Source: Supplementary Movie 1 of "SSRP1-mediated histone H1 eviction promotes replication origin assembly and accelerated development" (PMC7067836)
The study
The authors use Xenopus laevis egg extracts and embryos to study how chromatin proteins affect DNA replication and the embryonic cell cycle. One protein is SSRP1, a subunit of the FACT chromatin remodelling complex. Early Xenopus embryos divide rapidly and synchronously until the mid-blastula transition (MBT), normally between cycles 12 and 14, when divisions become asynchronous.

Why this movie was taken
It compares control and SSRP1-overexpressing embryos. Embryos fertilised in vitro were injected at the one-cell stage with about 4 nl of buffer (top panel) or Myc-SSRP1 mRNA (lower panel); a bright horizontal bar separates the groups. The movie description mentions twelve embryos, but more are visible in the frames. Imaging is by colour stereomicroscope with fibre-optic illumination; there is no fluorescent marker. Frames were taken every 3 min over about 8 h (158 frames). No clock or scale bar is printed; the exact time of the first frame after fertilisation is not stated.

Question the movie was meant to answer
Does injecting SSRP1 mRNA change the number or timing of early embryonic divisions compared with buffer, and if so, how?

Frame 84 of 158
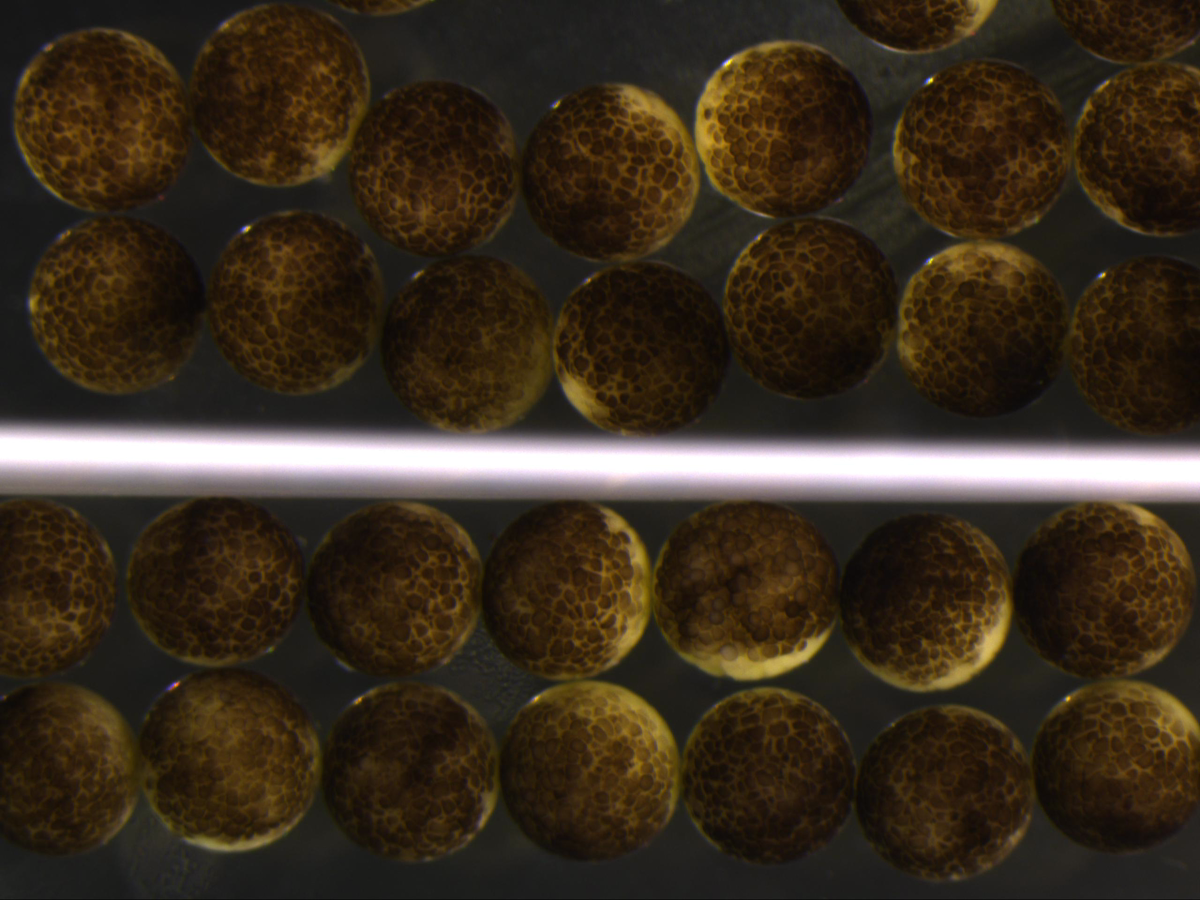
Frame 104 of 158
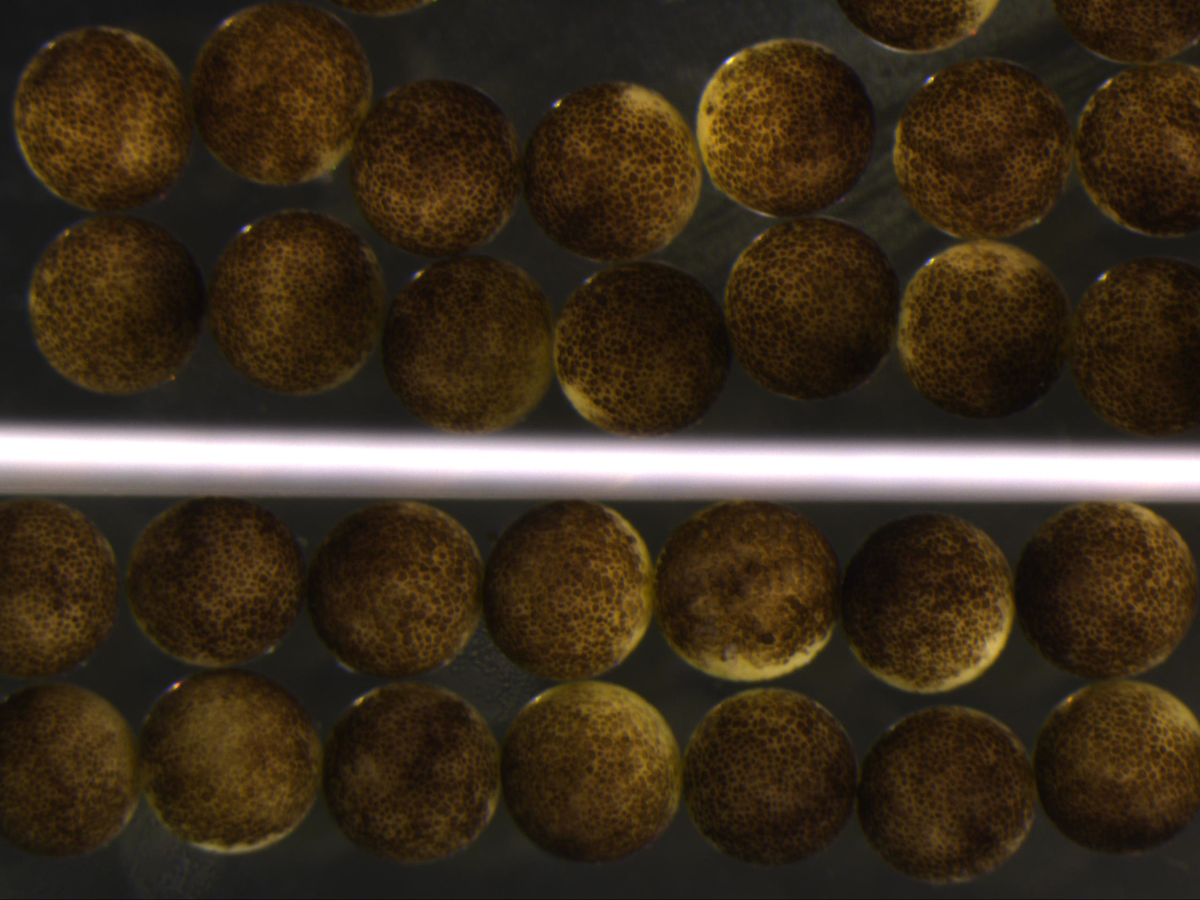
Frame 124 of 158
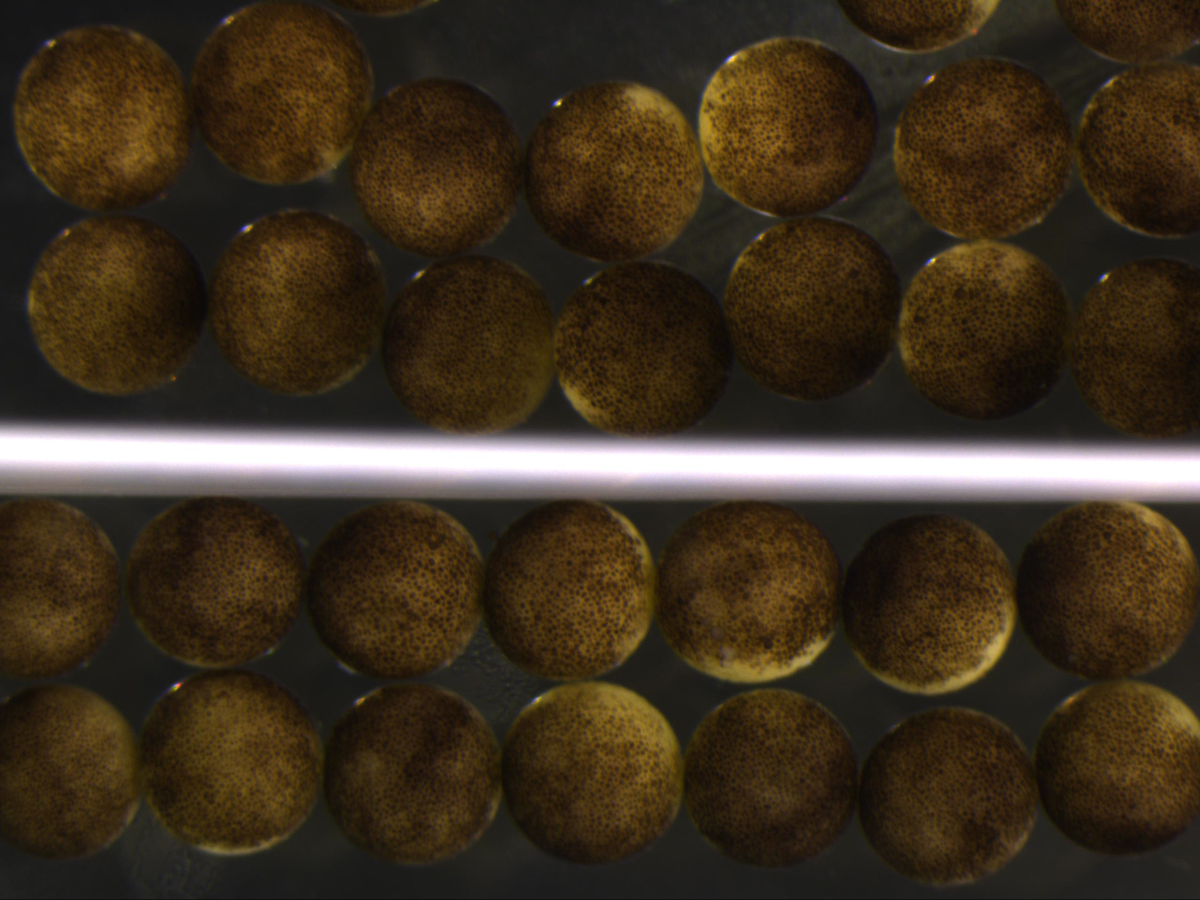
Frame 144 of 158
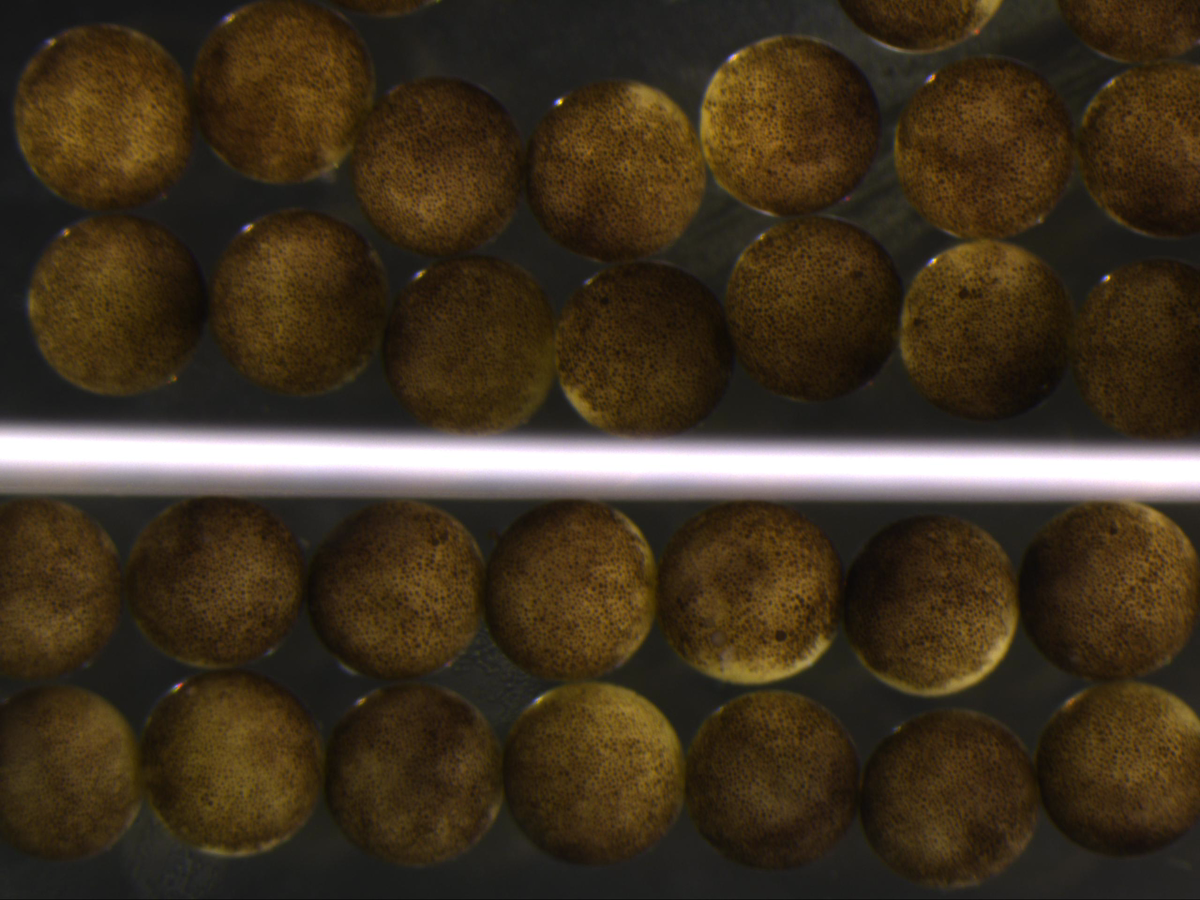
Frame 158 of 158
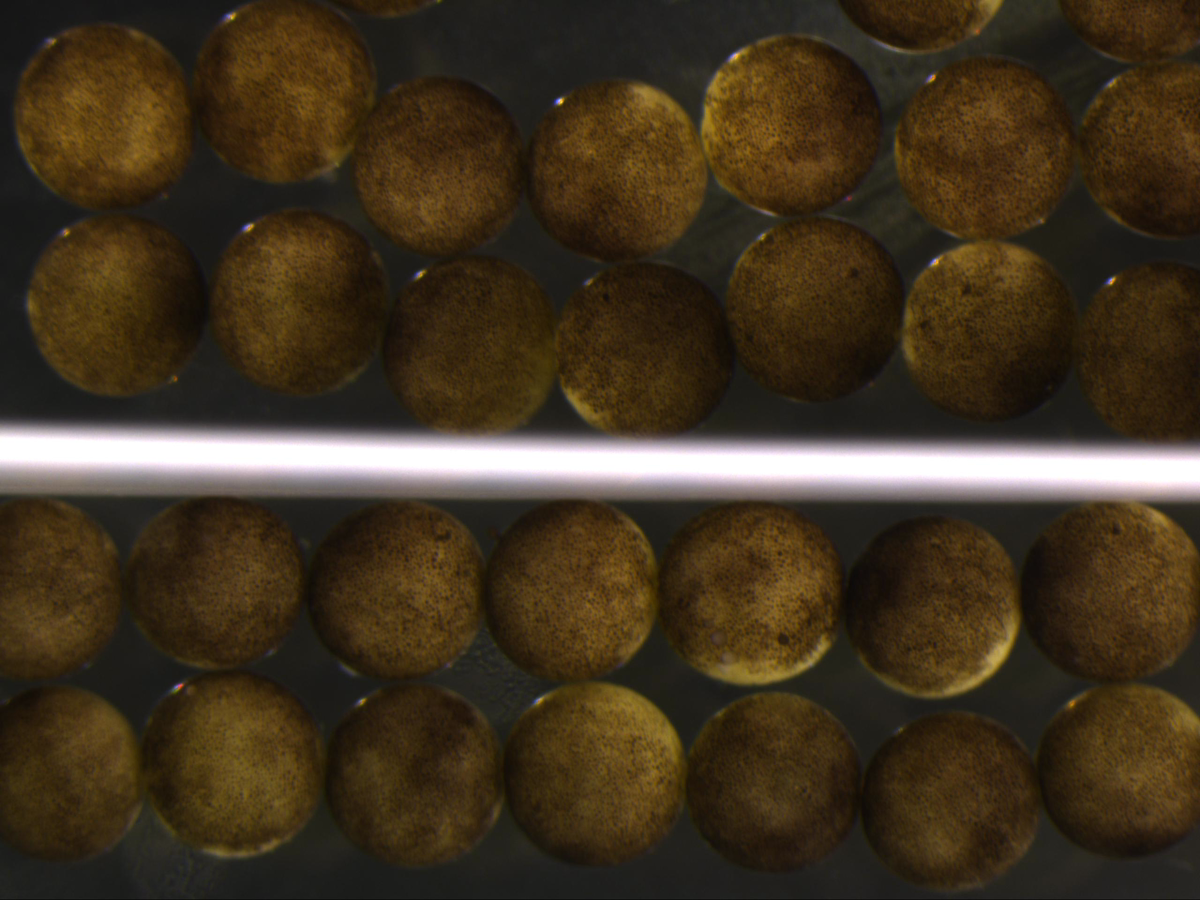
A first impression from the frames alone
Neighbouring control cells miss a cleavage before the MBT and one stays large, dark and undivided. Dark, oversized cells persist here while the surrounding mosaic becomes finer. The notes trace two neighbours, probably sisters, that sat out the twelfth cleavage near frame 97. One divided late and the other stayed whole to the end. Pre-MBT checkpoints are known to be weak, so a cell dropping out of the shared rapid cycle before the embryo slows is unexpected. If they are sisters, a fault in their mother's last mitosis, such as lost or missegregated chromosomes or a centrosome defect, could be inherited by both. The darkness may be pigment concentrated by apical contraction. The missed division is fairly secure; the cause is a guess.

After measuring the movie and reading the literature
Frog cells said to skip division divided
Two dark sister cells in a frog embryo that seemed to sit out the twelfth division most likely did divide, with a daughter partly hidden beneath the surface, although one of them then seems to have skipped or delayed the thirteenth, around when the embryo normally slows.

Frog blastomeres divide together until the mid-blastula transition (MBT). The first reader saw two dark neighbours in a control embryo that seemed to miss the twelfth division, surprising so early.

First, what could not be tested or came out against me. Only the surface is visible and nothing marks nuclei or membranes, so the identity of partly hidden daughters and the cause of any delay are untested. The right cell's outline did not halve at round 12 (ratio about 0.9). The left cell's area rose again to 102-119 px2 by frames 107-110. Dark spots in five other embryos were not traced.

The two cells are sisters. Their dark mother is visible from frame 68. At 76-77 she sheds a paler daughter from beneath and her outlined area falls to 0.64, as a halved sphere should. At 86 she splits sideways into the pair.

The twelfth round peaks at frame 97. The left sister then falls to about 0.66 of its area, elongates, and a paler body appears against it at 98-99. The right sister shows two compartments at 97 and by 103 is a disc overlapping another cell. So 1 of 2 cells divided by measurement, the second by image reading. This is close to the first reader's own refuting case, an inward division. Xenopus animal blastomeres are known to yield superficial and deep daughters. The right cell's 'late' division at 106-109 coincides with the thirteenth round.

A second dark cell in the same embryo shows area steps of 0.65-0.70 at rounds 11, 12 and 13. It supports the hidden-daughter reading and argues against dark cells generally dropping out.

What is left is one cell. The left sister has no abrupt area drop at round 13 and stays dark to the end, but its outline falls by about a quarter at 126-128, which may be another hidden division. The paper's marked MBT, 255 min after the fourth division, falls near frame 109. A missed thirteenth round would therefore coincide with the normal slowing, and would not show an unexpectedly early checkpoint.

The other movies show no clear equivalent (0 of 2), without a reliable detector. Neither the source paper's passages nor Fig. 6, Fig. 7 or Supplementary Fig. 5 mention such cells. The nearest work on cells failing at MBT concerns induced damage. I judge this a real sighting of dark cells with the key event misread, and of low interest.

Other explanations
1. Both cells truly skipped round 12 (first reader). For: they stay conspicuous, R's outline is almost unchanged and L regains area. Against: abrupt step in L with a new partner body; two-part R. About 0.1 for both; about 0.25 for R alone.
2. L shrank by apical contraction or brief mitotic rounding and relaxed. For: area recovers by 107-110; it is dark and angular. Against: the step coincides with the round, has the size of a halving, and a paler body appears; the second dark cell keeps its lower area for 11 frames. About 0.12.
3. Fault inherited from the mother's mitosis. Against: R splits into smaller cells from 106-109, and the second dark cell kept dividing. About 0.05; cause untestable.
4. Pigment clump or debris. Against for the tracked cells: cell-shaped, dividing, deformed by neighbours. Below 0.03. Open for the five untraced spots.
5. L kept dividing inward (possible step at 126-128). About 0.35, open.
6. Injection or handling damage. Open: no uninjected embryos are shown.

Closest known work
Nearest for the hidden division: PMC3800127 (passages read): Xenopus animal blastomeres divide to give superficial and deep cells. Same: a daughter placed under the surface. Differs: no dark cells timed from outside.
Nearest for a dropout near MBT: PMC2733083 (passages read): cells injured by SAMDC overexpression cleave normally and are eliminated at MBT; few such cells are confined in the blastocoel. Differs: induced damage; here L stays at the surface and death is not shown.
PMC5505860 (passages read): Chk1 and Drf1 in MBT lengthening, individual cells timed. No isolated dropout cell in the passages read.
PMC4351100 (passages read): spindle checkpoint acquired at MBT; a possible mechanism only.
PMC5554259 (passages read): cycle length and surface cell size near MBT; no single dropout cells in the passages read.
Left as new: only one cell, L, that may skip round 13.

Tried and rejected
A Laplacian dark-spot detector found mainly glints and edges and missed known cells; a morphological detector returned nothing; a threshold tracker for L jumped between neighbours. None is used. The outline fit merges cells for R and failed for L at 158. Neighbour area per cell from brightness minima is resolution-limited late, so L's relative size is not used as evidence. Seeds were placed by one reader, unblinded. My earlier reading that the second dark cell also stopped at round 13, and that dropout cells occur in about six embryos, is withdrawn: its outline fell again at 107-108, and the other five spots were not traced.

